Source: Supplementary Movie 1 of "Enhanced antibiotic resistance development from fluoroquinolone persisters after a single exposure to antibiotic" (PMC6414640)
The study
The authors treat stationary-phase Escherichia coli with a high dose of the fluoroquinolone antibiotic ofloxacin, which acts on DNA topoisomerases, and study persisters: genetically susceptible cells that survive treatment and can give rise to new populations. The dose and duration (5 µg/mL, 5 h) were chosen so that persisters are the only cells still able to form colonies.

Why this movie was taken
It is replicate 1 of the basic description of wild-type MG1655 cells in the period after ofloxacin has been washed away. Cells sit on LB agar with kanamycin, which retains the reporter plasmid; a trace of drug may remain after washing. The single panel overlays phase contrast (grey; cells appear dark) with GFP fluorescence (green). GFP is made from the recA promoter (PrecA-gfp) and reports on the SOS response to DNA damage. Images were taken every 12 min; 50 frames. No clock or scale bar is visible in the frames supplied.

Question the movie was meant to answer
After the antibiotic is removed, what happens over time to the growth, shape, division and reporter fluorescence of individual cells, and do persisters differ from non-persisters?

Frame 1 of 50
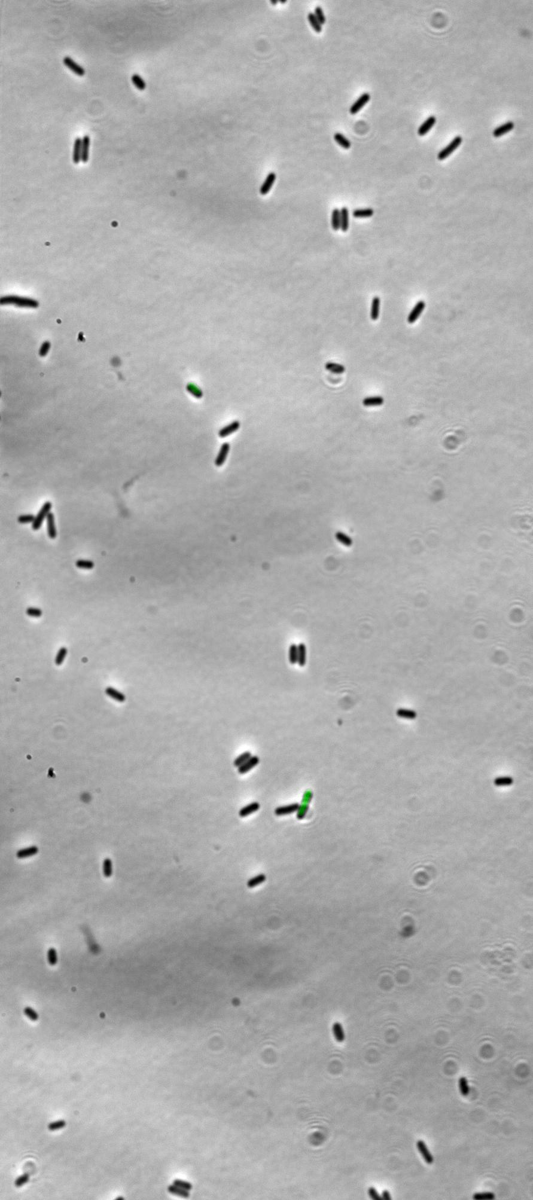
These are stationary-phase E. coli just released from ofloxacin into rich medium. From other work, ofloxacin traps gyrase and topoisomerase IV on cut DNA. When such complexes become double-strand breaks, RecBCD processes the ends and loads RecA onto single-stranded DNA; the RecA filament then triggers LexA to cleave itself. Loss of LexA derepresses the SOS genes, including recA, whose promoter drives GFP here, and sulA, whose product blocks FtsZ ring assembly so that a cell can elongate without dividing while it repairs. The experiment asks how cells pass through this sequence once nutrients return, and whether the rare persisters take a different path from cells that never found a colony.

At this moment the population still looks starved: nearly all cells are short, separate rods, singly or in small clusters, with no long filaments. They are evenly phase-dark, so most have kept their envelope and contents despite treatment, though that does not show they are viable. PrecA-gfp is evident in only about two cells, one lying alone and one touching a neighbour. The dark majority may still carry damage, since starved cells probably synthesise too little protein to report it. Nothing yet marks out a persister, and the early GFP need not do so.

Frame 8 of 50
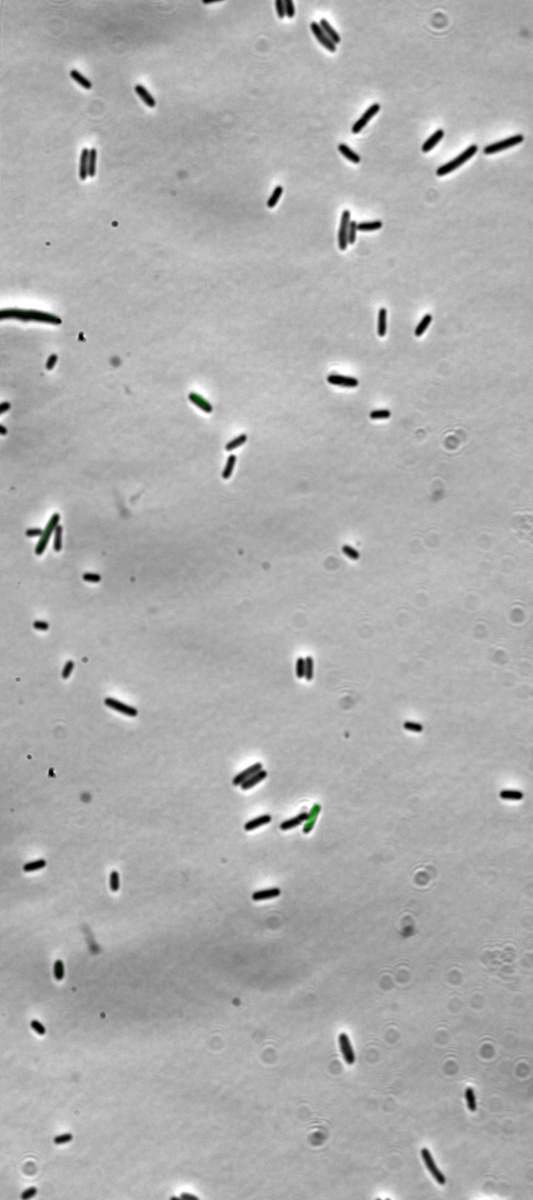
The starved population is waking unevenly: over about 84 min many cells resume growth, while others barely change. Several rods lengthen gradually by half to nearly double, including the long rod at the edge of the field, and I see no clear division. Nutrients have evidently restarted biosynthesis and wall extension in cells exposed to ofloxacin, so elongation alone cannot identify a persister. The missing divisions could reflect early SulA or nucleoid block of FtsZ assembly, but short stationary-phase cells also normally grow before their first division.

PrecA-gfp remains low in most elongating cells, so growth is visible before strong reporter output. A faint signal has appeared in the longest rod of one cluster, perhaps the first new SOS induction. The isolated cell that began GFP-positive dims as it lengthens, which fits dilution of older GFP rather than strong ongoing synthesis. Low GFP does not mean intact DNA: break processing, LexA loss, expression and GFP maturation all take time.

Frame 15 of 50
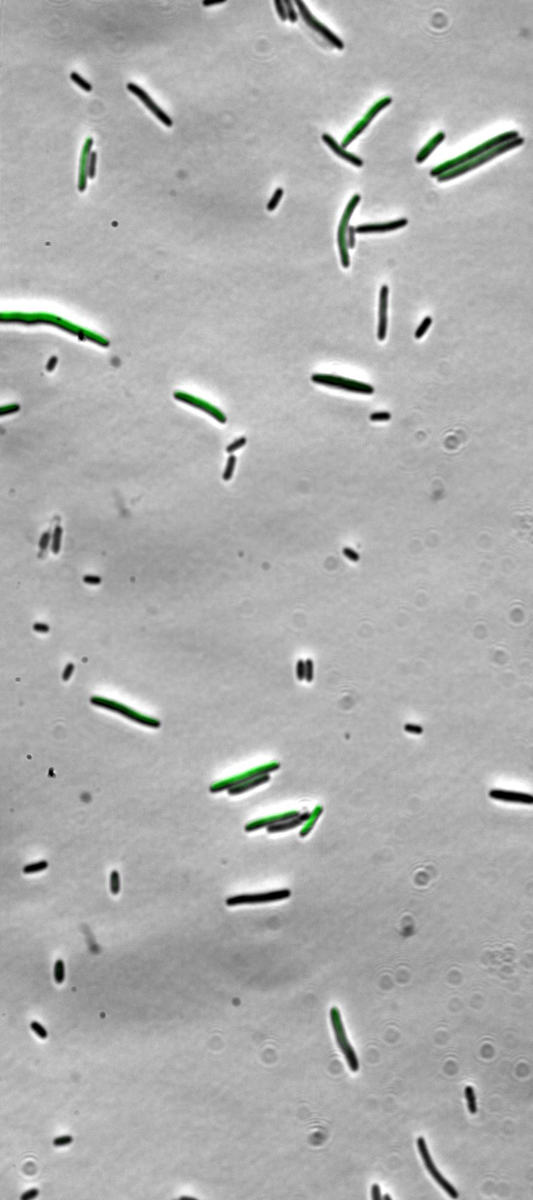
The growing cells now mount a widespread SOS response and become filaments. Over these 84 min many lengthen two- to two-and-a-half-fold without a visible division, and PrecA-gfp rises in most of them: about two cells are clearly positive as the interval begins, nine by 132 min and thirteen by 168 min, with brightness still climbing at the end. Renewed metabolism, and probably restarted replication, may be turning ofloxacin-trapped topoisomerase complexes into breaks that activate RecA; LexA loss would then raise both GFP and the division inhibitor SulA. The isolated early-positive cell brightens again as it lengthens, so new synthesis now outpaces dilution.

Growth and reporter output are not tightly coupled: several long rods remain dim, while the early GFP-positive cell touching a neighbour stays bright but barely grows. Many short cells neither grow nor light up, consistent with dormancy or death.

Death begins alongside induction. The early-inducing rod in the left-hand cluster abruptly bursts and disappears, and 12 min later the brighter of two touching rods at the top edge has emptied to a faint outline while its dimmer neighbour survives. SOS induction and growth therefore do not guarantee survival, nor can either yet identify a persister.

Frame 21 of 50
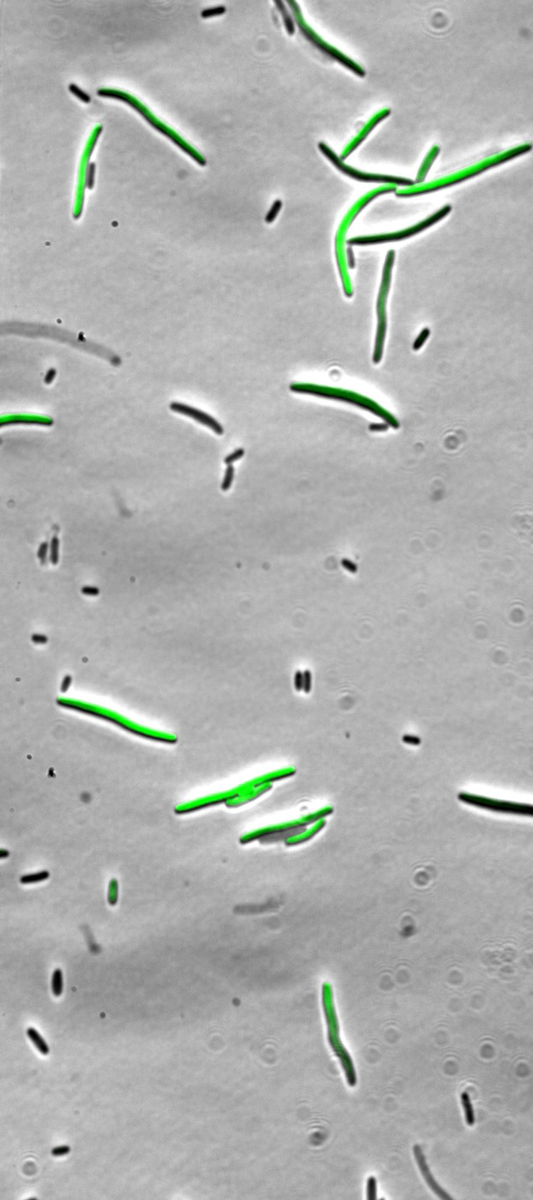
The filaments now split between two fates: continued growth under a strengthening SOS response, or sudden death. Survivors keep elongating, some by half or more, and PrecA-gfp climbs in most, including previously dim rods. I see no clear division, which fits sustained SulA block, though unsegregated nucleoids could contribute.

Several other growing cells lose their contents within one 12-min interval. The long filament at the field edge is at its brightest just before it becomes a pale ghost. One of two parallel filaments disappears as a bulge forms. Two filaments that never showed reporter also die: one that had grown nearly fourfold turns into a ghost, and another near the bottom bulges before fading. The isolated cell that was GFP-positive from the outset had lengthened about fourfold when it loses all its signal in one interval but keeps its outline, so its envelope probably leaked protein while the wall held. Irreparable DNA damage may underlie these failures, but the trigger is not visible.

Deaths strike bright and dark cells alike, so neither SOS level nor early elongation predicts survival. One short cell switches on GFP with little growth, showing that not all small cells are inert.

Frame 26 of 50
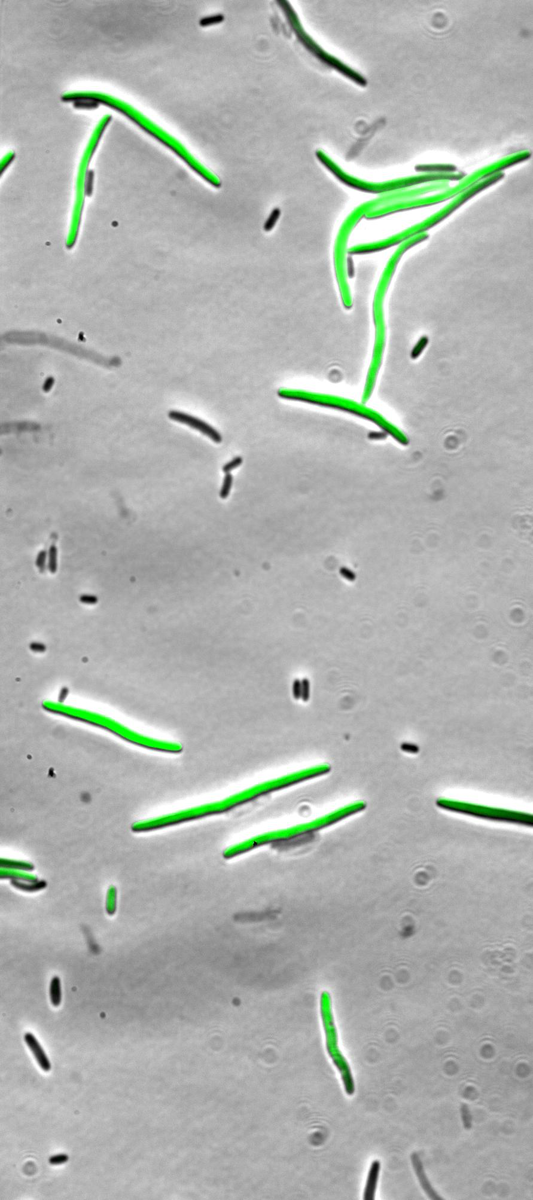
The surviving filaments are still growing under rising SOS, and DNA damage signalling now reaches late responders. The rod in the upper cluster lengthens by about half while PrecA-gfp climbs from faint to bright, chiefly in the last 24 min, and two dim neighbours brighten too. I see no clear division, so the block still holds. One filament at the top edge instead brightens for 24 min and then loses about half its GFP just as its elongation almost stops, so leakage or falling synthesis with turnover explains the dimming better than dilution by growth.

Growth itself is diverging: one of the parallel filaments extends by about half, whereas an isolated filament nearly doubles in brightness but does not lengthen, so making GFP does not require continued elongation.

Death continues one cell at a time. The left-edge filament and a bright rod in the cluster become ghosts, and two bright cells beside the parallel filaments vanish, one after bowing sharply. Another rod loses GFP over about an hour without growing, which suggests slow leakage rather than dilution. A short cell that never lit up, but had slowly doubled its length since release, fades to a ghost in one interval, so slow growth without SOS output offers no protection either. No persister is identifiable yet.

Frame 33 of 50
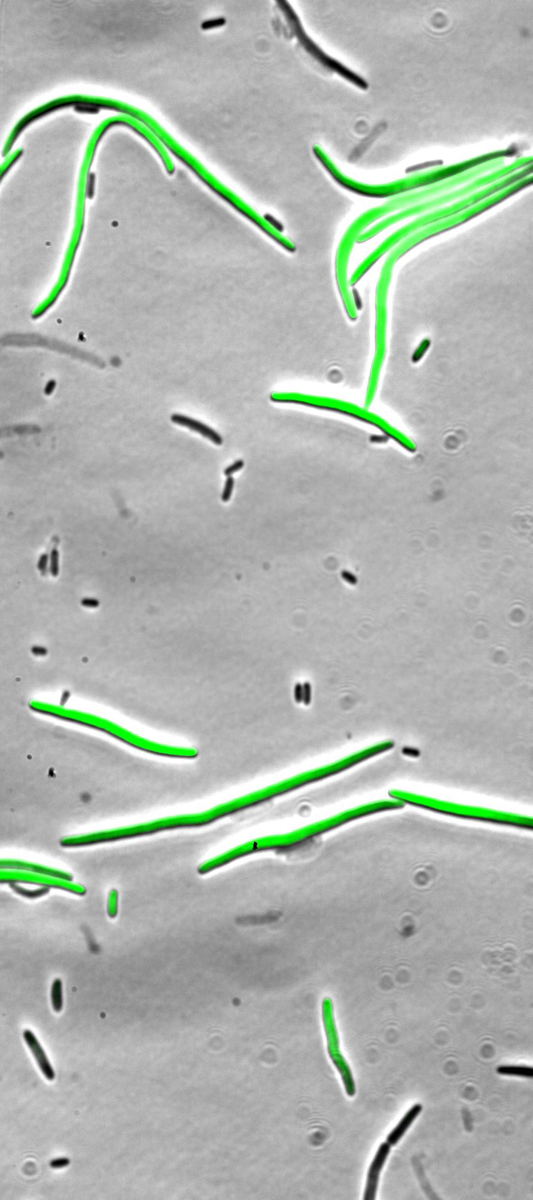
A GFP-dark lineage now divides while the SOS-induced filaments keep growing undivided. A dark cell whose tip has sat at the bottom edge of the field since the start extends into view, then constricts at about 6.2 h, leaving two rods end to end: the first clear division. Its visible end has shown no PrecA-gfp at any time, which suggests intact LexA and little SulA, leaving FtsZ free to form a ring. It may be a persister that passed through weak or brief SOS, or a cell that was never strongly induced; most of its length, and any earlier division, lies off-field. Another dark rod enters from the right edge.

The bright filaments diverge further. The top-left pair more than doubles, a parallel filament gains over half, and the right-edge filament grows and brightens, while the lone lower filament does not lengthen. No large visible filament bursts, so the wave of deaths has slowed, though a short rod in the cluster fades to a ghost.

The top-edge filament loses its last visible GFP without measurable lengthening, which again favours leakage over dilution.

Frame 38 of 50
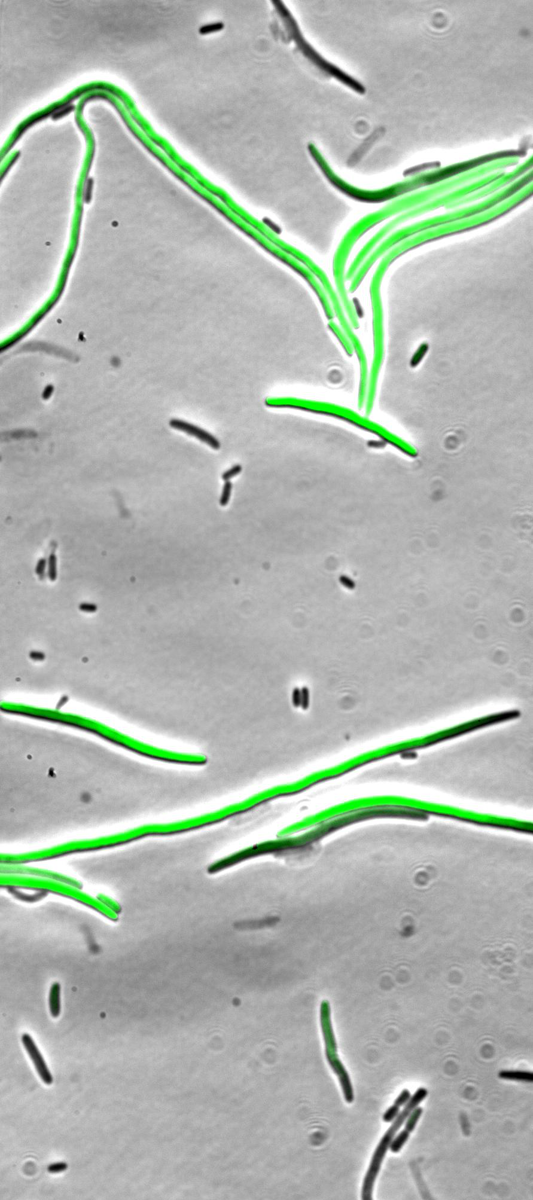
Division now begins in an SOS-induced filament while it is still bright. At about 7.2 h the inner of the two upper-left filaments pinches off a short cell from its advancing end, and both products carry strong PrecA-gfp. FtsZ can therefore form a ring before the reporter has fallen: stable GFP records past SOS activity, whereas SulA is degraded by Lon (PMC8764555), so the inhibitor may go first.

The longest filament extends at both ends, and in the last 24 min one terminal stretch turns GFP-dark while the rest stays bright. The filament above it also elongates as one end darkens. Because GFP diffuses through open cytoplasm, such a difference hints at a septum or other barrier, but no constriction is visible, and local leakage remains possible.

The bottom-edge lineage has become a cluster of at least five rods, so FtsZ-dependent division works there. Its first end daughter has itself divided, and one product now shows faint PrecA-gfp, a hint of residual damage in a mostly dark lineage.

Other filaments fail to follow. The lower parallel filament, the top of the right bundle and the lone lower filament dim with little lengthening, favouring leakage or GFP loss over dilution. The short bright rod by the left filaments is only pushed aside, not newly divided.

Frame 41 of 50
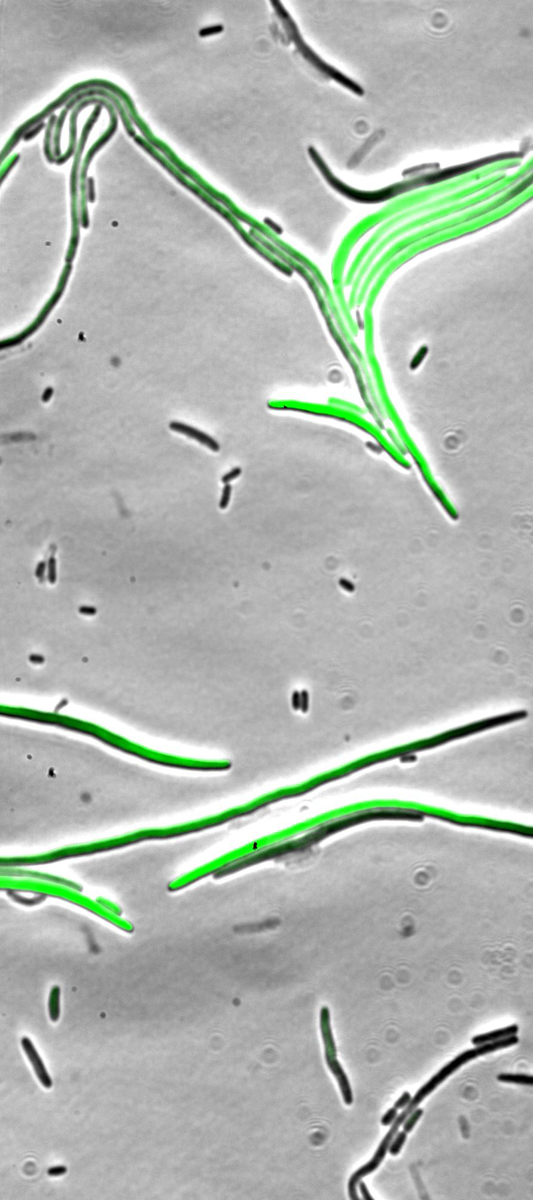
Persister-like recovery now spreads along the SOS-induced upper-left filaments, which divide at further sites as they leave SOS. By about 8 h PrecA-gfp has fallen along their whole length while they still extend fast enough to buckle into loops, so reduced synthesis plus dilution explains the loss better than leakage. Constrictions split the left arm and one strand of the pair, and the new ends slide past each other. LexA has probably reaccumulated after repair and Lon degraded SulA, freeing FtsZ. The first short daughter takes another course: pushed against the crossing filament, it stays bright and does not lengthen, so division does not by itself restore growth. Colony formation remains unproven.

The right-hand bundle stays bright and undivided, though one member pushes past the crossing filament, so growth precedes exit from SOS. The longest filament dims throughout but its dark end no longer advances, so its GFP loss is not a sign of recovery.

At the bottom edge, the GFP-dark lineage extends and divides again at its tip. The four short rods beside it, all daughters of its earlier divisions, have stopped growing, and one keeps faint GFP. Probably the cells cut from the old ends received damaged or missing chromosomes while the central stretch kept an intact copy.

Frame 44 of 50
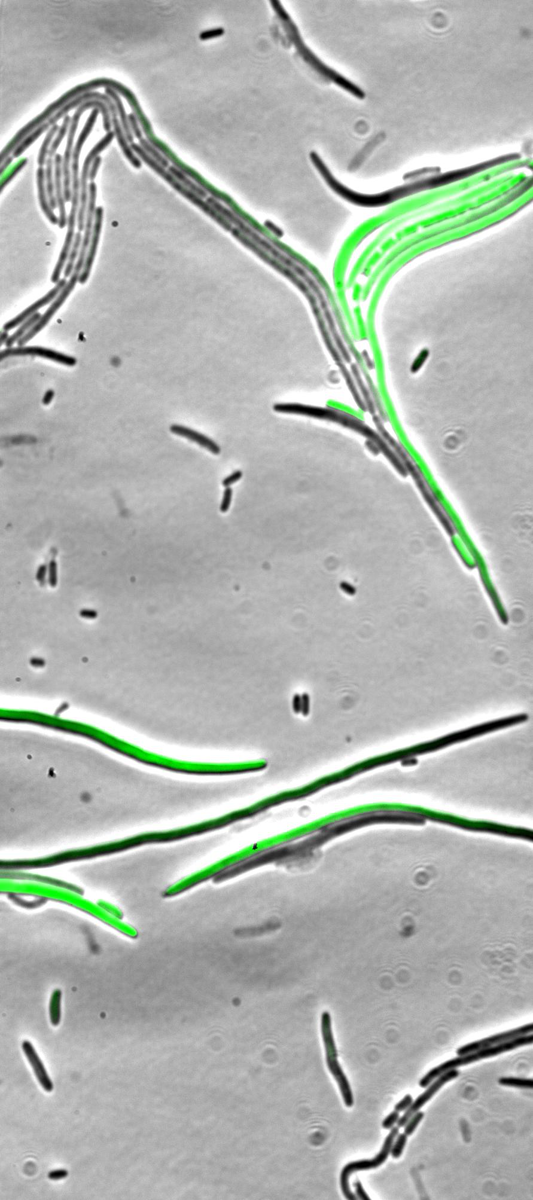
Persister recovery now becomes population growth: the upper-left filaments divide at many sites within 36 min, turning loops and strands into stacked rods. Their offspring keep extending and are almost PrecA-gfp-dark, so continued growth and division dilute old GFP while the promoter has probably returned toward repression. Near-simultaneous septation suggests that many intact nucleoids had already segregated along each filament and were waiting for FtsZ to be released. Two short end daughters are exceptions: one beside the crossing filament and one carried at the head of a strand keep a constant length and stay bright, as expected if growth is what removes GFP.

One strand of the right-hand bundle looks broken into short dark pieces at 8.2 h, is nearly continuous 12 min later, and looks broken again at 8.6 h. Septa would not close again, so this is more probably cytoplasm shrinking and refilling inside one envelope, a possible sign of stress, than division.

The bright filament beside the crossing loses all GFP between 8.2 and 8.4 h without dividing, yet stays phase-dark, too abrupt for dilution and probably envelope permeabilisation. The longest filament stays stalled, while the left-edge filament lengthens undivided and bright. The GFP-dark bottom lineage keeps expanding.

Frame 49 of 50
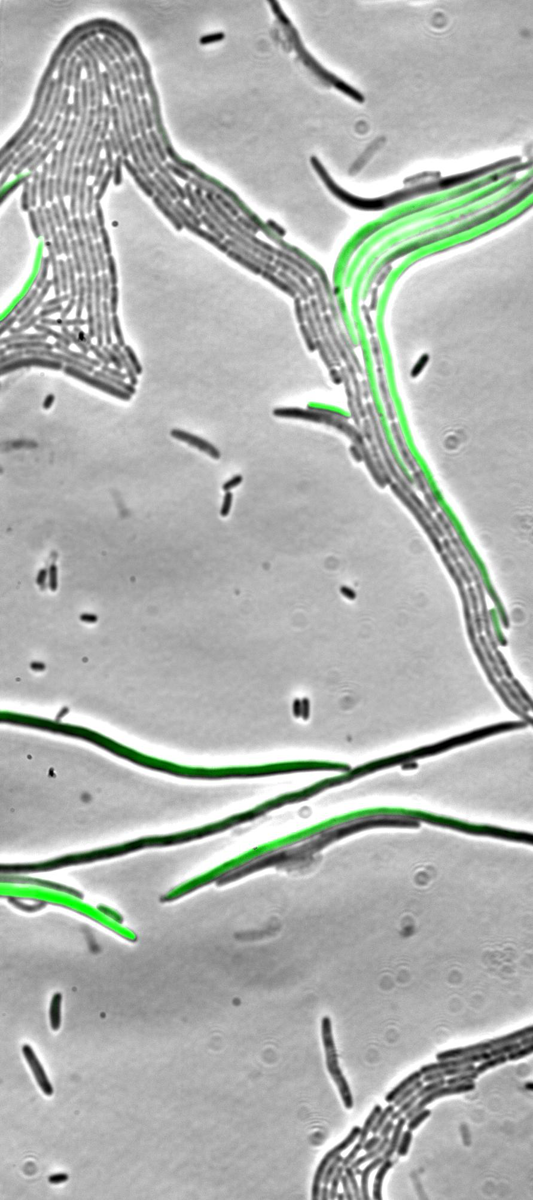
The recovered upper-left lineage is now a persister-derived microcolony, multiplying with SOS largely switched off. Over 60 min its stacks thicken as short daughters extend, slide past one another and buckle into new layers. They remain almost PrecA-gfp-dark through repeated divisions, which suggests most inherit repaired or undamaged chromosomes. A bright, undivided filament advances into view beside them, by its own growth or pushed by the colony.

The colony also invades the right-hand bundle: a chain of its dark short cells wedges up between two bright strands and climbs steadily by growing and dividing. The bundle members themselves have not recovered. The strand that looked fragmented is continuous and bright again along most of its length, and another dims without visible septa.

The left-edge filament extends steadily without dividing. It dims over the last 36 min, but cells that do not grow fade at the same time, so a field-wide drop in signal from imaging or bleaching could account for much of it and I cannot read it as exit from SOS. The same applies to two short GFP-positive cells that fade. The longest filament stays stalled, so growing long does not ensure recovery.

The GFP-dark bottom lineage has also become a multilayered microcolony, but with most of its early history off-field it cannot be called a persister.

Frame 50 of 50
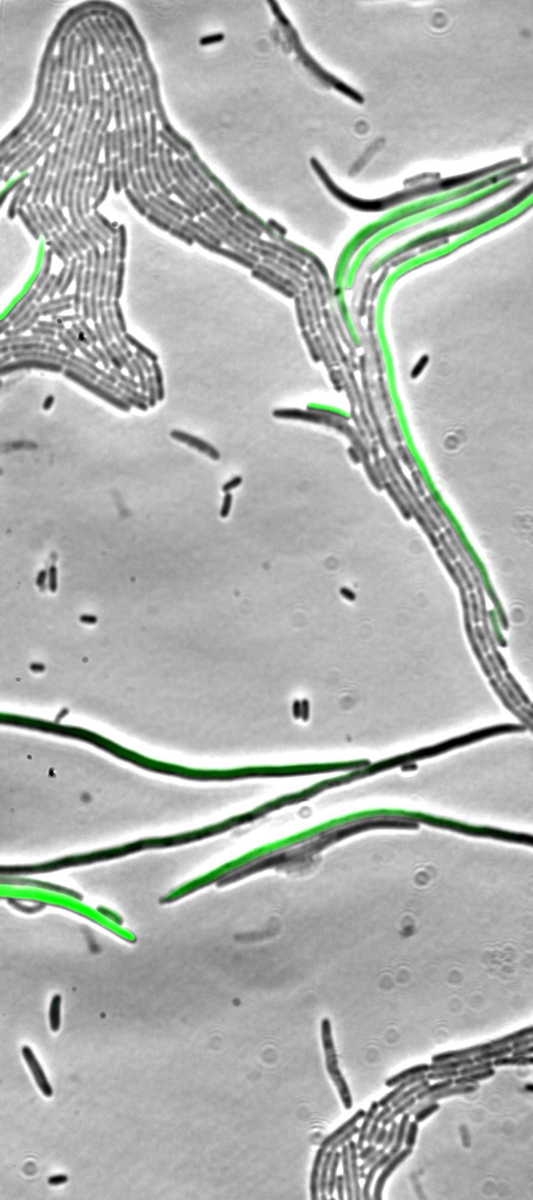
The persister-derived microcolony keeps growing, pushing its lower tip outward and shearing one column into a sharp kink, as daughters probably lengthen faster than the packed rows can slide. Its chain of short dark cells climbs further into the right-hand bundle. Cells stay short and nearly PrecA-gfp-dark, so division has remained coupled to growth since SOS subsided. The GFP-dark bottom lineage also expands.

Within the bundle, one long bright strand loses its GFP along its whole visible length in a single 12-min interval, leaving a pale track between its neighbours. That is far too fast for dilution and points to lysis or permeabilisation. It is the strand that looked fragmented more than an hour earlier, and its emptying all at once suggests it was still one undivided compartment; the earlier fragmentation was perhaps a warning of envelope or turgor failure. Death thus continues even beside recovering cells, nearly 10 h after release.

The left-edge filament extends past the crossing without dividing; the longest stays stalled, and most short cells remain inert. Across the movie, filamentation and SOS induction are shared by cells with opposite fates; sustained return to growth with division is what visibly separates the recovering lineage.

